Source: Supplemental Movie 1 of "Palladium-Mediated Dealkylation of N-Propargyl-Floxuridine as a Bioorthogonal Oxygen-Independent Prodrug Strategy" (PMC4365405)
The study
The authors made Pro-FUdR, the anticancer nucleoside floxuridine (FUdR) carrying a propargyl group on N3, designed as a masked drug to be uncovered by palladium outside the cells. They test it in human cancer cell cultures.

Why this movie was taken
It belongs to the time-lapse proliferation study. Cells were seeded in 96-well plates, grown for 48 h, then given fresh medium with the treatments. The line is BxPC-3 (pancreas adenocarcinoma) or HCT116 (colorectal carcinoma); the file does not say which. Four labelled panels: Pd-resins alone (top left), Pro-FUdR alone (top right), Pd-resins + Pro-FUdR (bottom left), unmodified FUdR (bottom right). Drug or prodrug was 3 µM for BxPC-3 or 10 µM for HCT116; resins 0.67 mg/mL; all with 0.1% DMSO. Phase contrast, no fluorescent marker, IncuCyte ZOOM, one image every 3 h over 5 days. The large grey spheres are the Pd-resins, about 150 µm across on average. No clock or scale bar is printed.

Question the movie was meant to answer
How do cell growth and appearance change over time under each of the four treatments?

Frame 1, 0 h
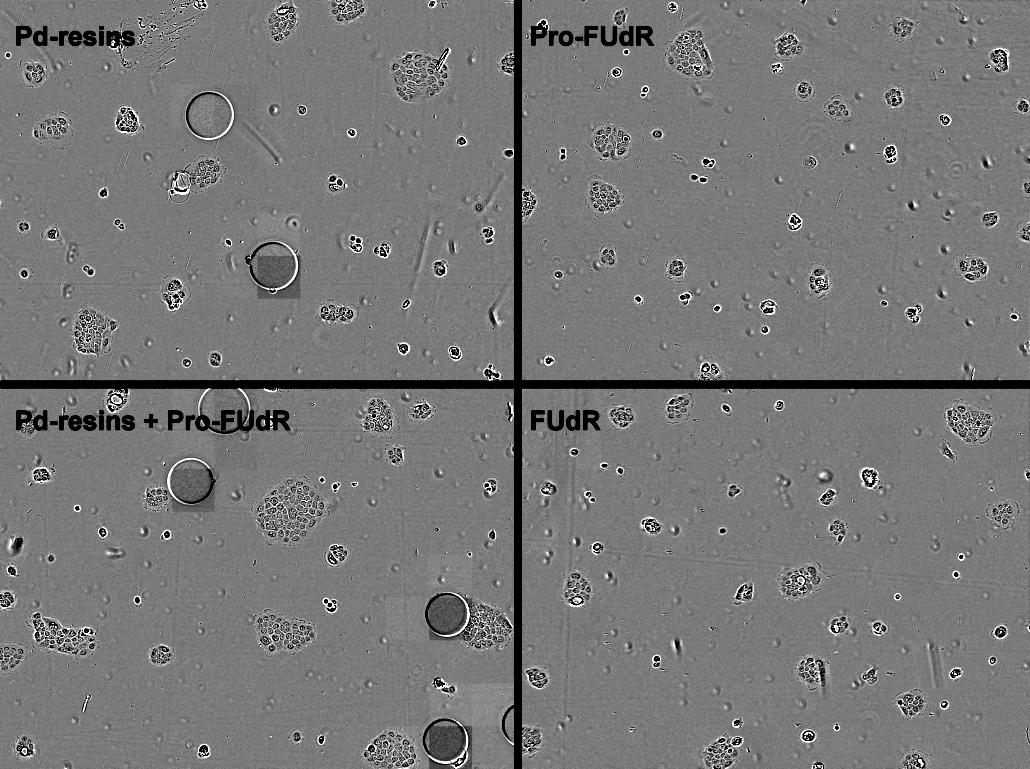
These are epithelial carcinoma cells growing as cohesive islands, probably held together by cadherin junctions as in other carcinoma lines. Each island enlarges as its cells divide and its rim spreads over bare plastic. Every division requires a full round of DNA synthesis, and so a supply of thymidine nucleotides, which is what FUdR attacks. From other work, cells take up FUdR and thymidine kinase phosphorylates it to FdUMP, which blocks thymidylate synthase and starves replication of dTTP. The propargyl group on N3 is meant to prevent this, probably by spoiling recognition by the activating enzymes. The Pd-resins, far too large to be engulfed, should remove it in the medium, releasing FUdR for cells to take up. The experiment asks whether prodrug plus palladium reproduces FUdR's effect while each alone spares growth.

At the start all four cultures are sparse and similarly healthy. Single cells, doublets and compact islands of up to several dozen cells sit on mostly empty plastic, many islands edged by a thin spread lamella. Some compact, phase-bright cells may be mitotic, poorly attached or dying. An island touching a resin looks intact, so contact has caused no obvious early damage. The combination panel begins with some of the largest islands, so growth should be judged against each panel's own start.

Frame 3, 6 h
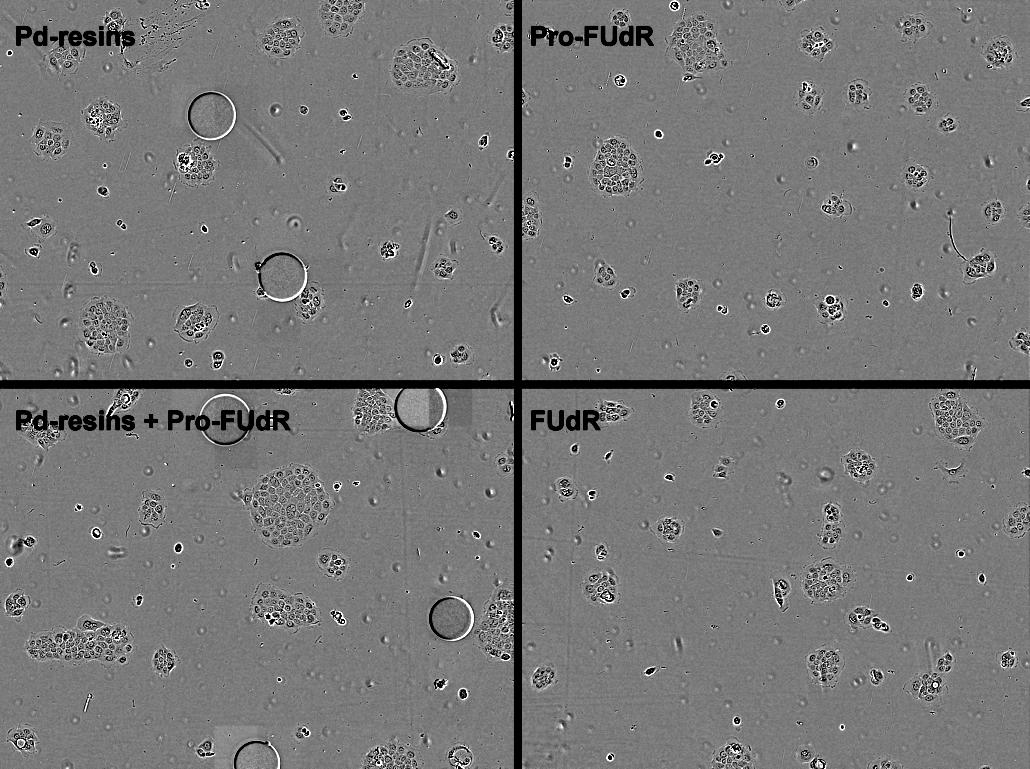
In all four cultures, cells are spreading and moving rather than showing a drug response. Many compact, phase-bright clusters have flattened into islands with visible cell outlines and thin lamellae, including under FUdR. They were therefore probably contracted or incompletely spread, perhaps from cooling and the medium change, so fewer were dying than I first allowed. Actin-driven protrusion and new integrin adhesions would re-spread them within hours, without DNA synthesis.

Islands also crawl as units and join on contact: with Pro-FUdR alone, two neighbours become one larger island by 3 h, and an elongated island in the combination culture appears to form the same way. Such growth is merging, not division.

The loose resins shift and roll, and the combination island once touching one remains intact after separation. FUdR's lack of visible effect is expected: even with thymidylate synthase blocked, cells must enter or be in S phase and run short of dTTP before proliferation falters, so 6 h cannot yet show whether palladium has released drug.

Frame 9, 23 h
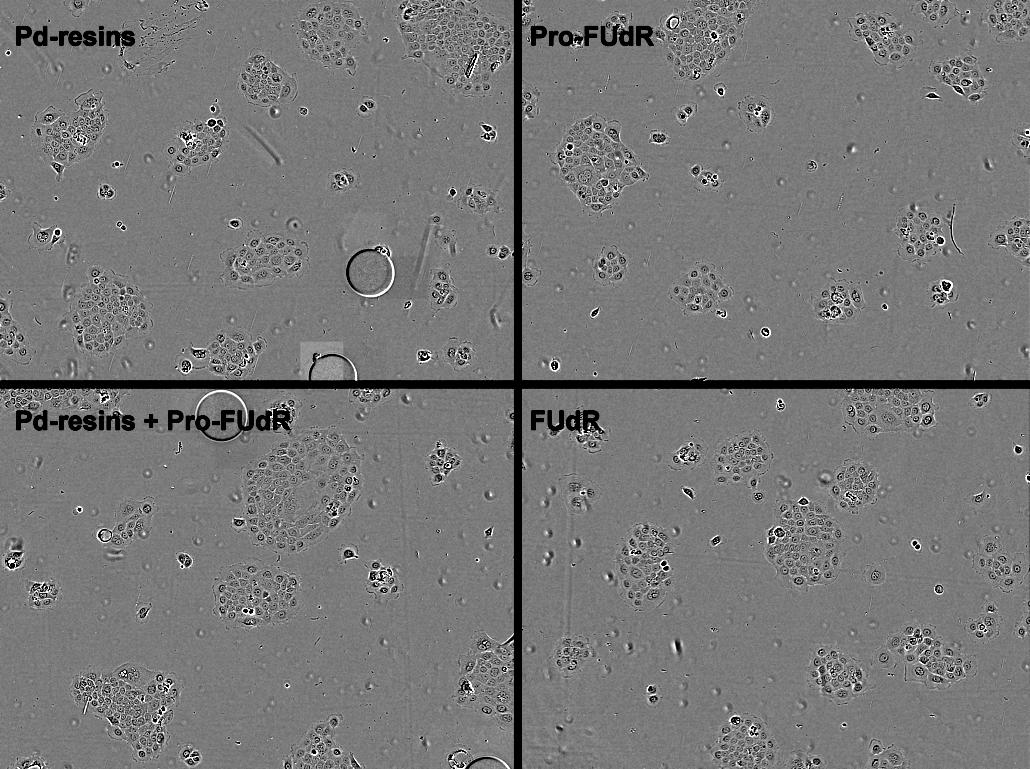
The islands are expanding in all four cultures, so neither FUdR nor the combination has yet stopped growth visibly. Part of the expansion is crawling and fusion: under FUdR the central island takes in its small neighbours by 18 h, and two islands at the left join between 18 and 20 h. Cells are also dividing. The oval island in the combination culture meets no neighbour, yet its visible nuclei rise from about 35 at 6 h to nearly 50 at 23 h. Cells already past S phase when drug arrived could still divide, as could cells not yet short of dTTP if FUdR is released slowly. Arrested cells can keep making protein and enlarging, so spreading may still hide an early block.

In the combination culture, the largest island thins at its centre from about 12 h while its rim stays crowded. Outward traction by rim cells may stretch the interior; drug-induced enlargement is possible but unproven. The elongated island there takes in a small neighbour by 12 h and then broadens into a compact one, as cohesive cells rearrange.

With resins alone, an island that had touched a bead spreads and enlarges after the bead rolls away, further evidence against contact toxicity.

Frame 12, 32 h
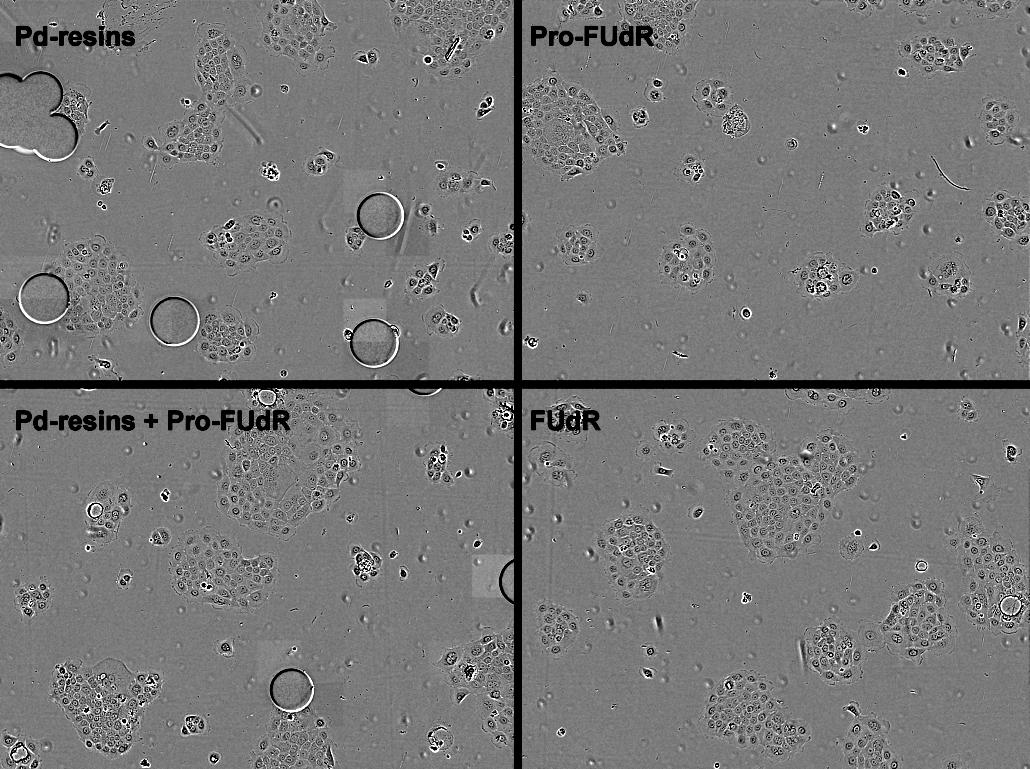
Collective migration and junction formation are reshaping the cultures faster than any visible arrest of proliferation. Under FUdR, the central island joins its upper neighbour by 29 h and another by 32 h. With resins alone, two islands become one elongated island by 32 h. Rim protrusions probably bring neighbours together, and new cadherin contacts then hold them, which needs no DNA replication. FUdR's large island therefore cannot be counted as proliferation; a dTTP shortage may already be slowing its cells unseen.

In the combination culture, the largest island keeps its flattened interior, while the one below spreads and pushes out a lobe. Pro-FUdR alone also shows a broad island with a flattened centre, so this shape is not specific evidence of released drug.

Compact granular clumps appear by 29 h with Pro-FUdR alone and with resins alone. Their sudden arrival suggests loose cells or debris settling rather than local killing. Islands touched by newly arrived resins remain cohesive.

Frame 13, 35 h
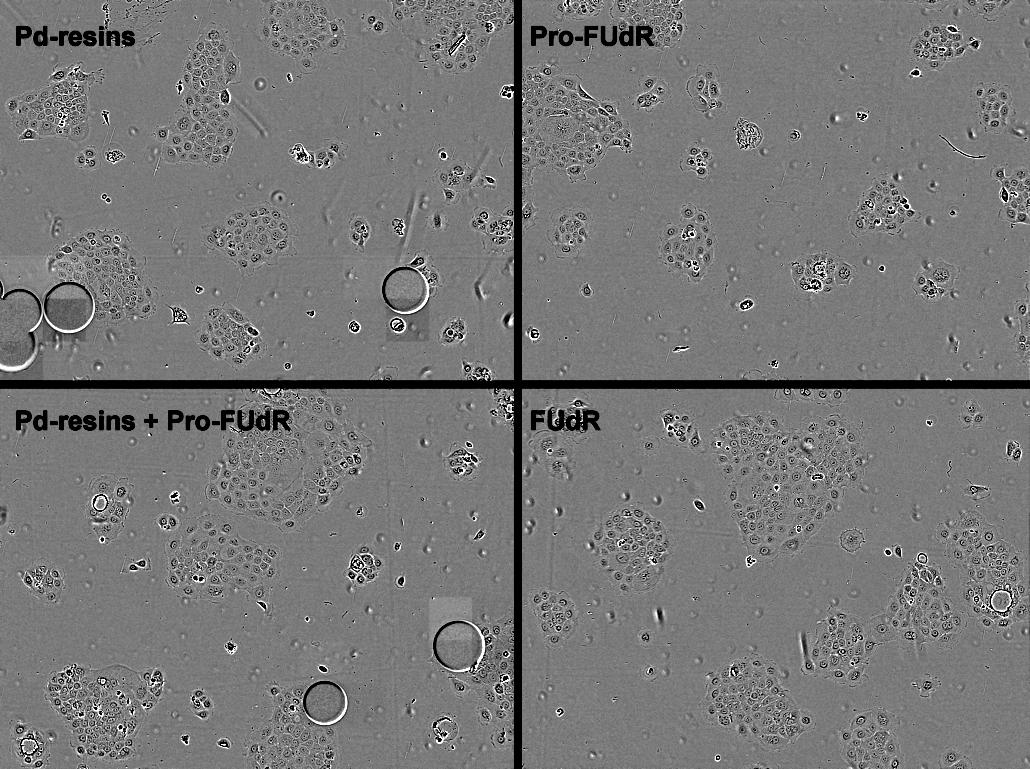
The cells keep remodelling their islands, and no treatment yet shows a clear arrest. With resins alone, the resin cluster rolls away and uncovers a cohesive island with clear cell outlines and an intact rim. Cells beside or beneath the palladium carrier thus stayed attached, which again argues against acute contact toxicity. The recently fused island there has broadened across its waist, as cells probably exchange neighbours along their new junctions.

In the oval island of the same culture, compact phase-bright cells seen at 32 h are gone and the sheet is flat again. They may have rounded for mitosis, divided and respread, although 3 h sampling misses the division itself.

Under FUdR, the fused central island smooths its outline, and two islands at the lower right now appear joined. In the combination culture, the two upper islands close most of their gap. These movements need no DNA synthesis, so dTTP depletion could already be limiting replication without stopping them.

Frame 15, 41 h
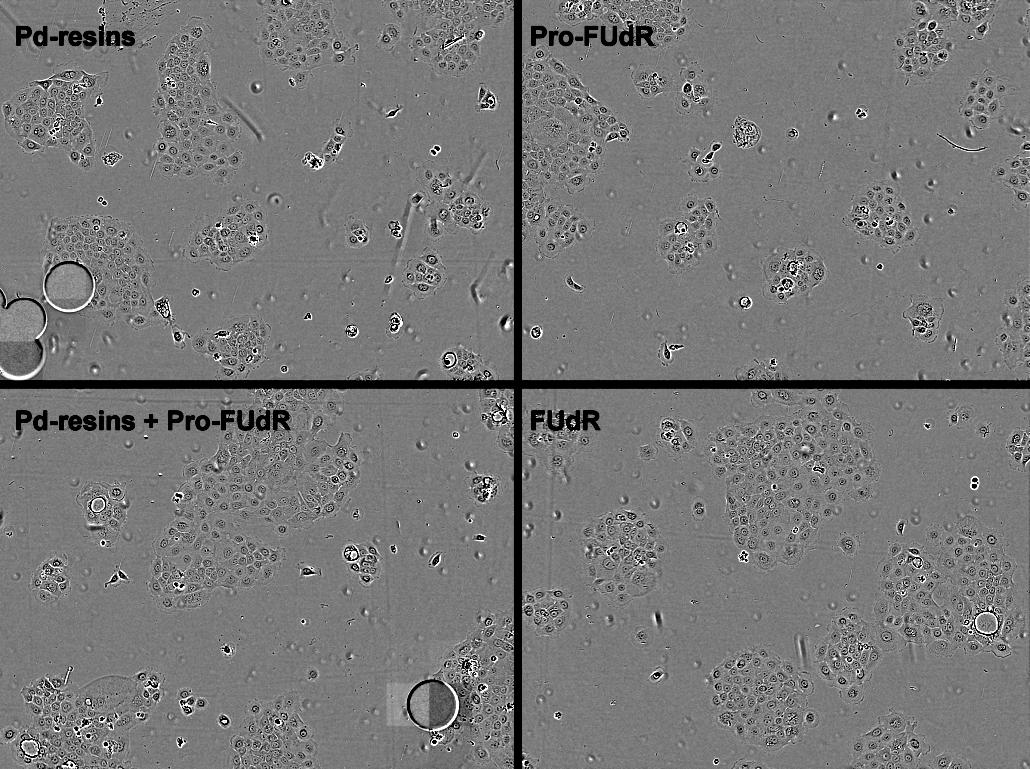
The cells are still joining islands by migration, now most strikingly in the two cultures where active drug is present or expected. In the combination culture, the two upper islands meet and form one continuous sheet by 41 h, and the lower-left island reaches the small neighbour beside it. Under FUdR, the two right-hand islands become one. Rim cells are probably still protruding and building junctions, so any dTTP shortage has not disabled adhesion or motility. These larger sheets say little about division.

With resins alone, compact phase-bright cells reappear in the oval island and in the one below it, after largely flat stages. Repeated mitotic rounding fits, but some are granular and irregular and could be dying cells or settled debris. Where loose resins rolled off, in this culture and the combination, cells remain attached.

With Pro-FUdR alone, most islands stay separate and change little in size, so sparing of proliferation is not yet demonstrated.

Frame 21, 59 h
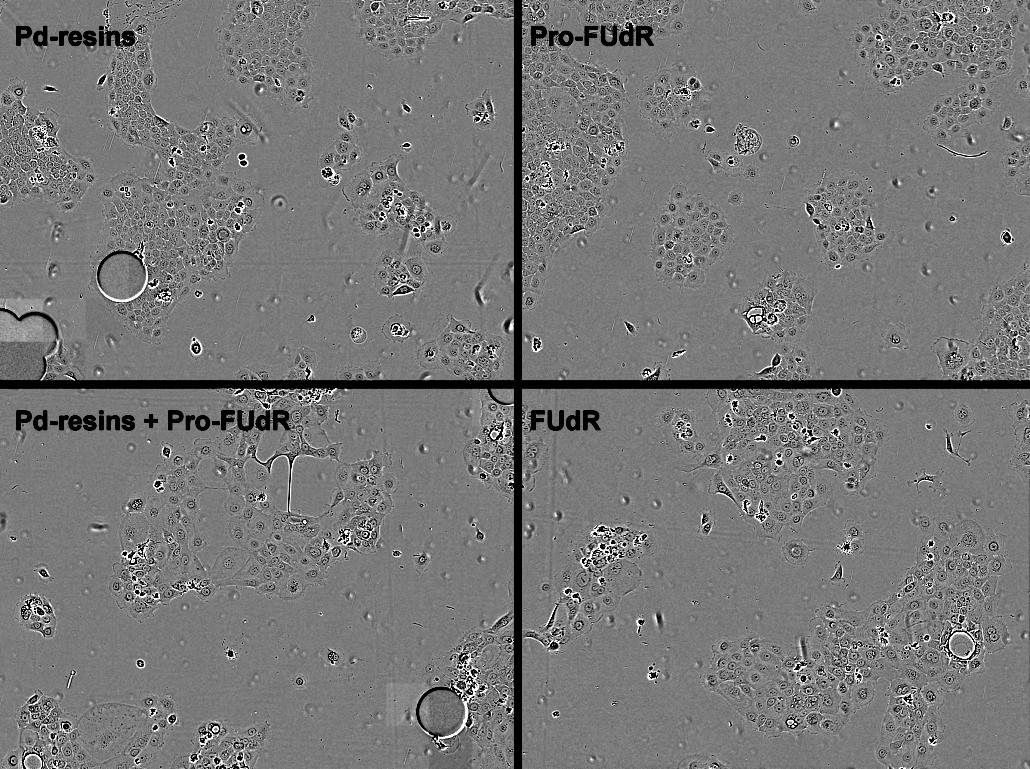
The drug-exposed cells now diverge from the controls, consistent with palladium having released active FUdR. In the combination culture, cells of the large sheet become broad, flat and widely spaced, even as it takes in small islands on both sides. One rounded gap opens at 53 h. A second, larger one appears beside it by 56 h where a very broad cell had lain, and by 59 h the two have run together, leaving a taut cellular strand across the gap. The cells probably keep growing and pulling on their neighbours while dTTP shortage blocks replication, so no new cells replace those lost and weakened junctions tear; loss or retraction of single stretched cells could start the holes.

FUdR cells enlarge similarly. The right-hand and lower islands join into one main sheet by 50 h, while the left island shrinks to a phase-bright, granular cluster with a few flattened cells beside it. Some are probably dying, although retraction looks similar.

With resins alone, cells stay small and densely packed as islands fuse by 53 h and then join the one above by 59 h. Pro-FUdR islands also stay compact, and several now hold more cells, so sparing looks likelier than at 41 h. Phase-bright clusters occur there too, so they alone do not identify drug toxicity.

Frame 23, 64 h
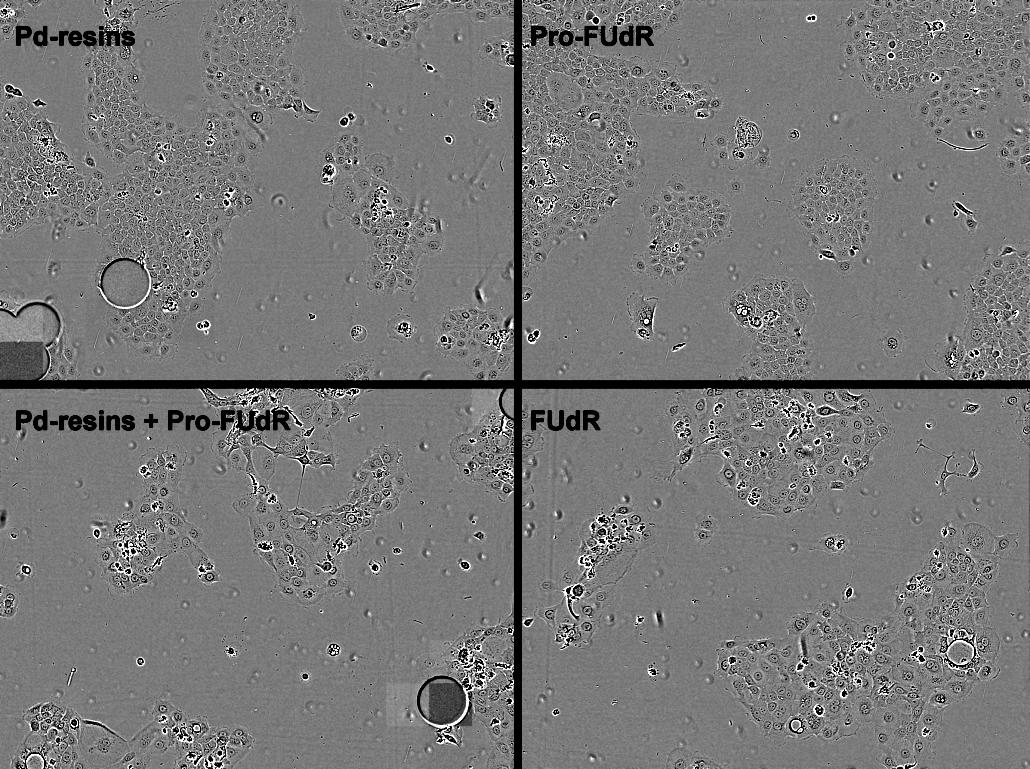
The thinned sheet in the combination culture is now breaking apart, as sparse, enlarged cells can no longer bridge the pulls from either side. Its lower margin arches inward between the left and central parts by 61 h. By 64 h those flat bridging cells have retracted or gone, leaving the left part as a separate piece, and the strand across the older gap has thinned. Actomyosin tension probably concentrates on the few remaining contacts; death of bridging cells could also break them. Between the lower-left islands, one giant flat cell, roughly 200 µm across, draws in its free margin by about 50 µm to a taut, dark edge, so a single enlarged cell is holding the two islands together.

FUdR cells remain large, but their main sheets hold together, so tearing is not an inevitable result of the drug and probably also depends on how thin a sheet was.

With resins alone, the left island joins the central sheet and two right-hand islands fuse. Pro-FUdR islands also fuse, at three places. Both controls keep small, crowded cells, consistent with continuing division and a prodrug that stays largely masked without palladium.

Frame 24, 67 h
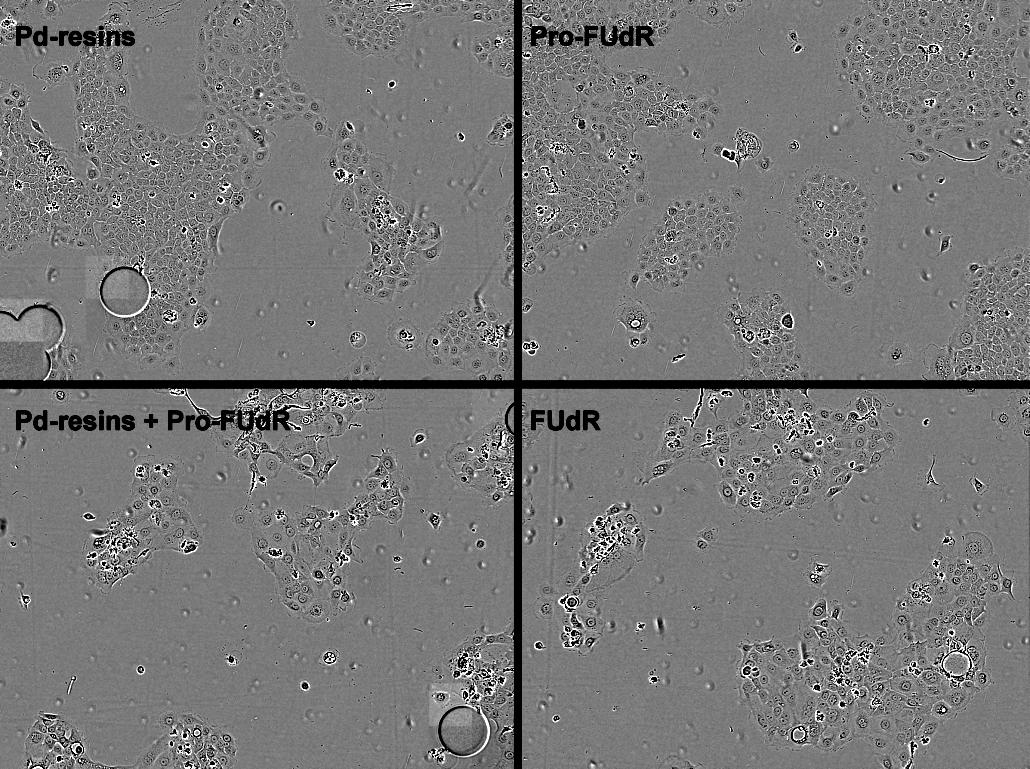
The combination sheet keeps fragmenting as its last thin connections fail, with no sign that new cells are replacing them. The taut strand across the upper gap is gone by 67 h, and the narrow column of cells beside it now ends in a tapered process, leaving the central island apparently cut off from the cells above. The two sides do not spring far apart: cells of the upper margin have advanced toward the gap around a small round hole. Cells therefore still protrude and remodel, and contact loss or local retraction explains the break better than strong recoil alone. The giant flat cell between the lower-left islands has also gone or retracted, leaving at most a thin strand low between them, while the left island pulls in its projecting tail. Death of bridging cells remains possible.

FUdR cells stay enlarged in mostly continuous sheets. With resins alone, crowded islands keep advancing, and two on the right nearly meet. Pro-FUdR islands remain compact and densely cellular, so the contrast with the combination persists.

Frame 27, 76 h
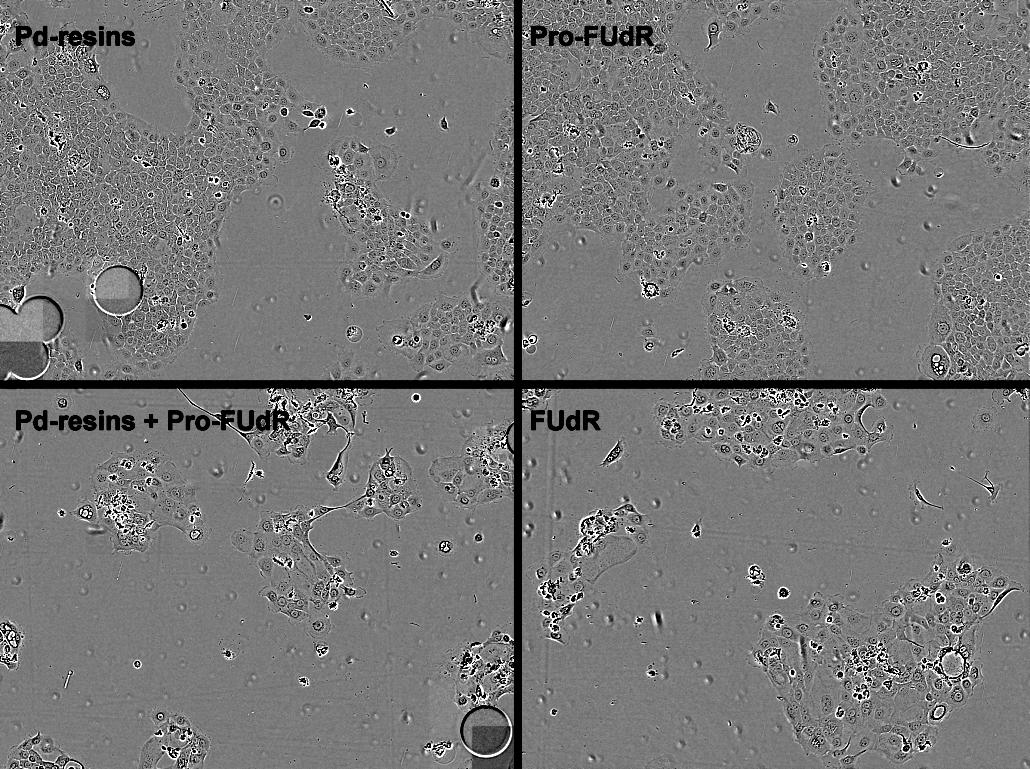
The drug-exposed sheets keep coming apart, while the controls close their gaps. In the combination culture, the small hole in the upper margin widens through 73 h and opens by 76 h, leaving its former rim as a dangling strand. The advance I noted at 67 h did not rebuild the sheet. The broad link between the central island and its right-hand lobe also narrows to a taut cord beside an arched edge, as enlarged cells probably pull on too few contacts. The left island instead spreads into a fan around its phase-bright cluster, so surviving cells can still protrude.

FUdR now shows similar weakening: the upper sheet's left projection thins, leaving a separate cell by 73 h, and its lower margin recedes. Retraction and cell loss could both contribute.

With resins alone, small, packed cells fill the upper-left gap. With Pro-FUdR alone, the left sheet absorbs the neighbouring island and the bottom island enlarges, consistent with continued proliferation.

